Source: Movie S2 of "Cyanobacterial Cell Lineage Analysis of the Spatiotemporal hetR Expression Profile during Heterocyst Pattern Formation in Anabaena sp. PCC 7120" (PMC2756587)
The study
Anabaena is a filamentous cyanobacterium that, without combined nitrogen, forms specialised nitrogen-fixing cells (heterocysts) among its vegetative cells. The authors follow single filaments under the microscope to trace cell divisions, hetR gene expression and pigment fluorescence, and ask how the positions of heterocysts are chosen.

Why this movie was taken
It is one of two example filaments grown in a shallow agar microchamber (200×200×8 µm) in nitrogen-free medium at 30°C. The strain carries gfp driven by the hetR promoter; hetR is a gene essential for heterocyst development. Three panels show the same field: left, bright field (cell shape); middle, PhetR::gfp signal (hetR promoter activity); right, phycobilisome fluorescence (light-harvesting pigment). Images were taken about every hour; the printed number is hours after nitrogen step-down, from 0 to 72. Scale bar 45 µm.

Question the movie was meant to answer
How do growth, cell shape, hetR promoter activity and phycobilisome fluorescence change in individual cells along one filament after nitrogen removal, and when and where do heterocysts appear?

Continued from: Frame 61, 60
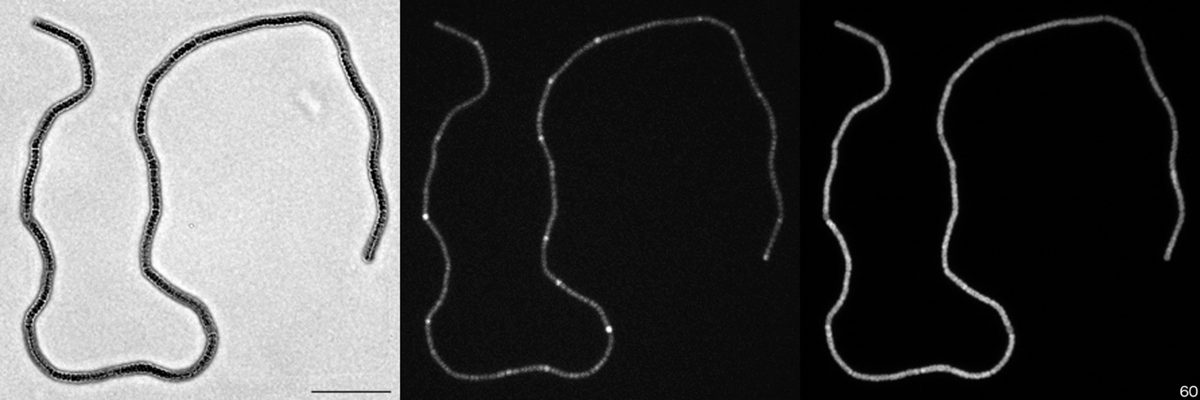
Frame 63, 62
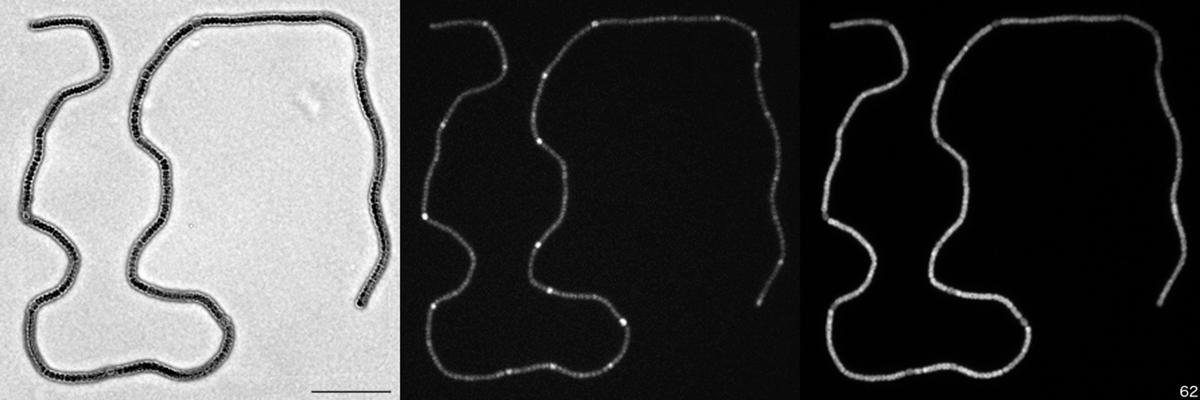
Pigment loss now spreads from the earliest hetR-activating cells to many others. By 62 hours about ten single cells along the chain have fallen to roughly half to two-thirds of their neighbours' phycobilisome fluorescence. Nearly all of them were PhetR::gfp candidates at 60 hours, so antenna breakdown follows promoter activation by only about two to three hours. The inner-arm cell, about 18% along, is pale and rounded with a distinct rim by 61 hours, and the loop-corner cell looks similar by 62. Pigment breakdown and envelope remodelling probably underlie this, making them advanced proheterocysts; nitrogen fixation is not shown.

Most 60-hour candidates persist at both later time points, several brighter, so they form a real single-cell pattern rather than flicker. Cells toward the outer tip also strengthen relative to their neighbours, though most there keep nearly normal pigment.

Vegetative cells still lengthen the filament by about 17%, to roughly 890 µm. The outer tip slides 12–15 µm each hour while the inner arm folds sharply at its pale cell, supporting the idea that its junctions are more flexible, perhaps because heterocyst connections narrow.

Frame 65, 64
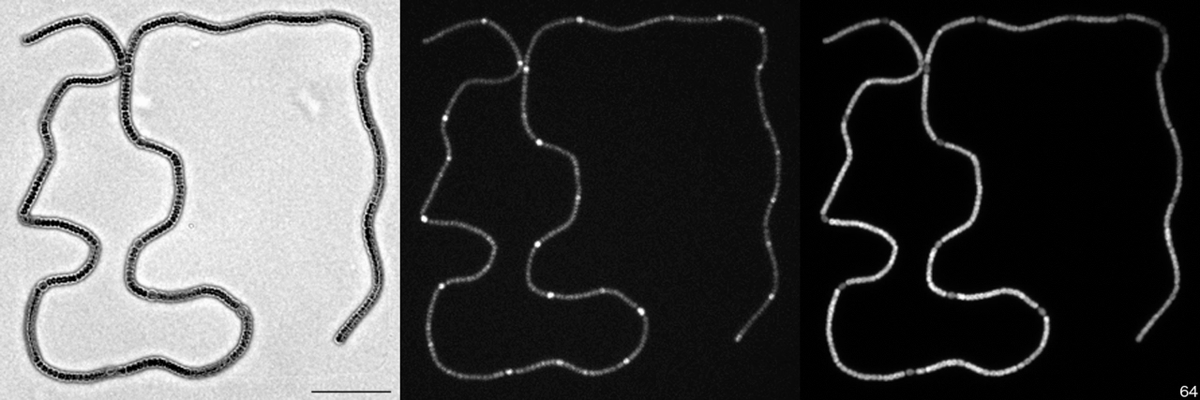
The gaps in phycobilisome fluorescence now deepen and extend into the near part of the outer segment, so the expression pattern is becoming a pattern of differentiating cells along most of the chain. By 64 hours they mark many strong PhetR::gfp cells, including several along the upper wall and one at the new inward bend further out. Antenna breakdown in these cells probably explains the gaps, since dilution by growth or a focus change would not pick out the same isolated cells. They are late proheterocysts or young heterocysts; nitrogen fixation remains unshown. Only near the outer tip do bright cells mostly keep more of their pigment.

One 60-hour candidate in the lower loop behaves differently. Its PhetR::gfp weakens and broadens, and its phycobilisome fluorescence stays nearer to normal, so it may not have committed. A cell between two inner-arm candidates strengthens, perhaps filling an interval widened by growth.

Vegetative cells still lengthen the filament by about 15%, to just over 1 mm. Two arms touch at 64 hours beside proheterocysts that were already bright before contact, so contact did not trigger them.

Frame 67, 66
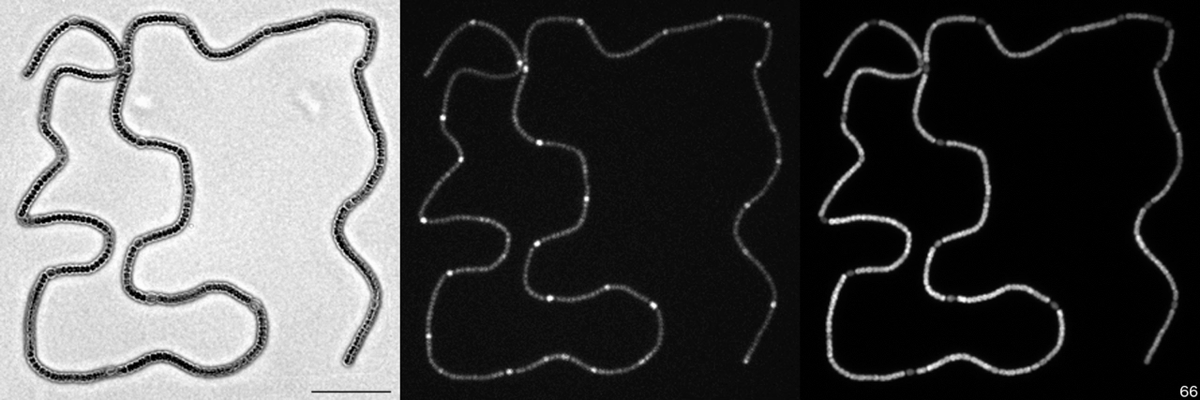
The early differentiating cells keep their places while one weak candidate gives way to its neighbours. In the lower loop, the fading candidate now appears as two touching, dimmer PhetR::gfp beads with no clear pigment gap, so it probably divided instead of committing. A cell on each side of it, roughly 10 to 20 µm away, brightens from 64–65 hours. This is what lateral inhibition would predict when a candidate weakens, although the inhibitor is not imaged.

Elsewhere strong PhetR::gfp and pigment gaps persist. In the outer segment the cell at the inward bend, flanked by pale junctions, has a clear gap, and by 66 hours the cells at the wall beyond the upper corner and nearer the outer tip also dim to just over half of their neighbours. Pigment loss therefore reaches the outermost segment a few hours after it began elsewhere. An inner-arm cell between established candidates brightens and holds its lead.

Vegetative cells lengthen the filament by about 12%, to roughly 1.15 mm. The hourly rate has fallen from about 8% before 63 hours to about 6%, so growth is beginning to slow. The outer tip advances about 9 µm, then only 4 µm, as the cells behind it bow inward. Nitrogen fixation remains unshown.

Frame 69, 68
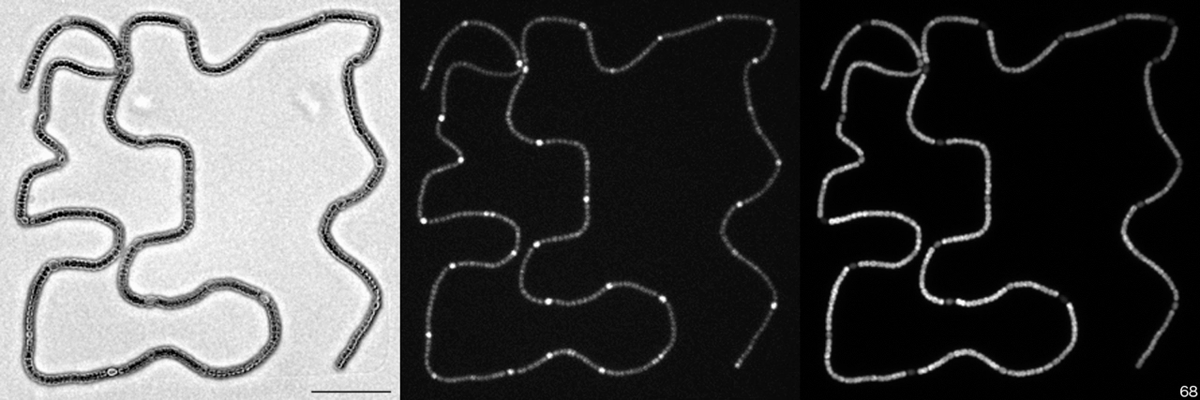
Late-joining cells now fill wide gaps in the pattern while older ones mature. In the inner arm's long U-turn, a touching pair of cells before the turn and a single cell just past it raise PhetR::gfp from about 67 hours; the pair and the single cell lie about 30 µm apart. As growth carries established cells apart, inhibition probably falls below threshold midway between them. A weak spot near the inner tip is only provisional. In the lower loop a second candidate without a pigment gap, until now one bright bead, resolves into two dimmer beads by 67 hours, so it too probably divided before committing.

One cell in the first part of the inner arm and one in the lower loop show strong refractile rims from 67 hours, both with pigment gaps, consistent with thicker envelopes, though focus contributes. In the outer segment, the already bright wall-contacting cell rounds by 68 hours, and the chain folds more sharply there, again linking flexible junctions to differentiation.

The filament lengthens only about 10% in two hours, to nearly 1.3 mm, so growth continues to slow. Nitrogen limitation is plausible, as is crowding; nitrogen fixation remains unshown.

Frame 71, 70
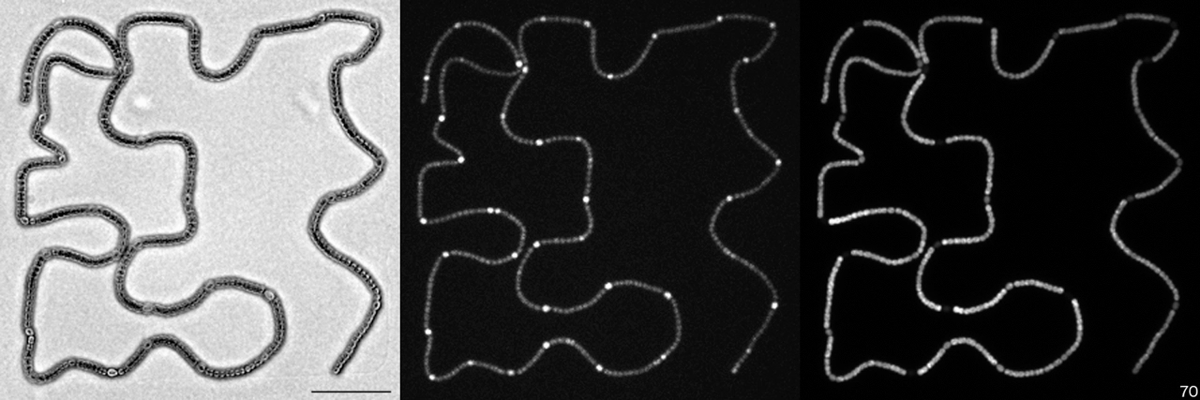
The oldest differentiating cells are finishing the loss of their antenna pigment while intervening cells still join the hetR program. Several cells that were dim grey in phycobilisome fluorescence at 68 hours, including those in the lower loop and upper arm, are nearly black by 70. Vegetative cells dim only slightly, so the deepening gaps probably reflect continued degradation. A cell in the vertical inner stretch develops a distinct refractile rim, and the chain kinks beside it, again suggesting flexible junctions.

PhetR::gfp strengthens in the formerly provisional spot near the inner tip, and in several spots between established candidates. Two touching cells in the U-turn both stay bright, without clear pigment gaps. They may be sisters whose mutual inhibition has not selected one. In the lower loop the outcome differs: where the second candidate apparently divided, one cell regains strong PhetR::gfp while the beads beside it stay dim.

The filament again lengthens only about 8–9%, and the inner tip slides about 4 µm per hour. The U-turn now presses against another arm. Growth therefore remains slow, with no recovery yet to indicate nitrogen delivery.

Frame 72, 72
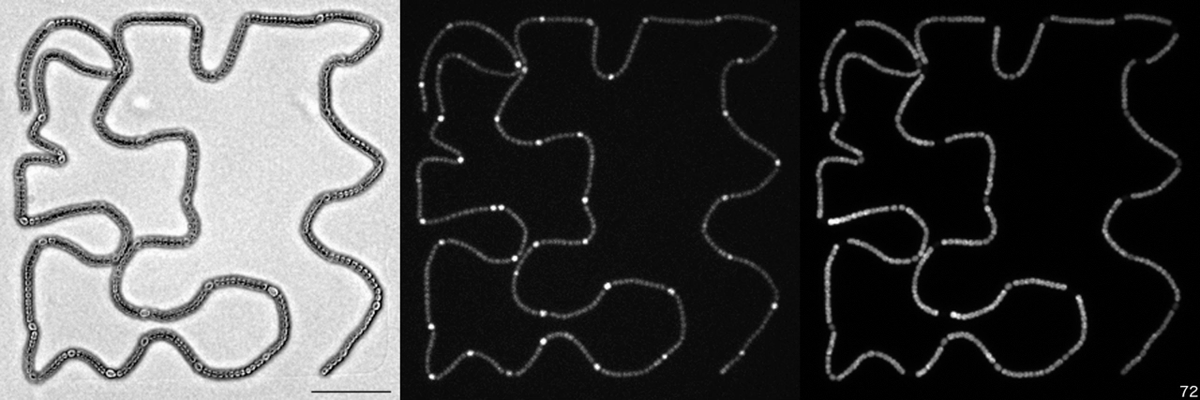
The established pattern now matures: pigment gaps that were already distinct along the outer segment's wall-side arm and at its inward bend deepen to nearly black, as happened earlier in the inner cells. A few late cells beside or between them, one just beyond the upper corner and one below the inward bend, show only shallow new gaps, so differentiation is still being added there. All coincide with cells marked by PhetR::gfp. More cells in the lower loop and inner arm now show rounded bodies with strong rims, and the one in the vertical inner stretch swells noticeably as the kink beside it sharpens, consistent with envelope maturation and flexible junctions.

The cell near the inner tip begins to dim in phycobilisome fluorescence. The touching pair in the U-turn both stay bright, so neither has yet been suppressed.

The filament lengthens by only about 7% in two hours, to nearly 1.5 mm, tightening the upper bend against the wall. By the end, promoter activation that began at 53–58 hours has led to pigment gaps from 59–62 hours and spaced probable heterocysts, but without a growth recovery, nitrogen fixation remains unshown.

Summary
Vegetative Anabaena cells photosynthesise and divide. Without combined nitrogen, isolated cells switch on hetR, stop dividing and become heterocysts, which in known physiology feed fixed nitrogen to their neighbours. Here a chain about 43 µm long lengthened slowly until roughly 18 hours. It then grew along its whole length, doubling about every 11 hours from 27 to 49 hours and about every 9 hours from 53 to 63, although the chamber walls had blocked both ends near 43 hours. PhetR::gfp stayed low until the mid-fifties, when a loop-corner cell (from 53–55 hours) and an inner-arm cell (from 56) brightened progressively. By 60 hours about seventeen single cells were bright with dim cells between them, consistent with HetR self-activation and lateral inhibition, although inhibitors were not imaged. Pigment loss began at 59–60 hours in the first two cells, reached about ten by 62, and became almost complete in the oldest by 70–72, when several had rounded shapes and refractile rims. New cells activated hetR in widening intervals, and two early candidates apparently divided without first losing their pigment. Elongation slowed from about 64 hours, and the filament ended nearly 1.5 mm long.

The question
The movie answers partly. Order and position are clear: vegetative growth comes first, single-cell hetR activation follows (53–60 hours), then pigment loss (from 59–60) and envelope-like changes in the same cells. The 53-hour frame shows no pattern, the 62-hour frame shows spaced bright cells already dimming, and the 72-hour frame shows pigment gaps at most bright cells. Early candidates lay mostly 20–70 µm apart, and later ones filled gaps between them. Most divisions and lineages could not be followed at this resolution. The exact moment of commitment and the start of nitrogen fixation are not shown, so "probable heterocyst" is the safest term.

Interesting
Patterning came only after almost four doublings in length, and growth slowed a few hours after it began. A second filament in the same kind of chamber patterned similarly late, near 60 hours, whereas filaments beneath a flat agar plate in the same study had bright single cells by about 26–32 hours. Something about the chamber preparation, perhaps residual nitrogen in its agar, is therefore a better guess than a peculiarity of this filament. The timing is well supported, the cause is not. Test it with pre-starved cells, washed agar and a 2-oxoglutarate or NtcA reporter.

Not every hetR-bright cell committed. In the lower loop one candidate, bright at 60–62 hours with little pigment loss, became two dimmer beads by 66 hours while cells on each side took over. A second resolved into two beads by 67 hours, and one cell there then brightened again. Division probably competes with commitment, or dilutes HetR; alternatively, inhibition came first and division followed. I am fairly sure of the reporter change and moderately sure of the divisions, which lack a clear septum view. Image these cells at higher magnification with a septum marker, and block division at different times.

Sharp bends often form at differentiating cells, as at 62 and 72 hours, perhaps because narrowed heterocyst junctions are more flexible. A bend near the future loop-corner proheterocyst existed long before, so bending might instead mark particular junctions or affect exchange through them. The association is fairly convincing, its direction uncertain. Bend filaments microfluidically while imaging hetR and calcein exchange, and compare a hetR mutant.

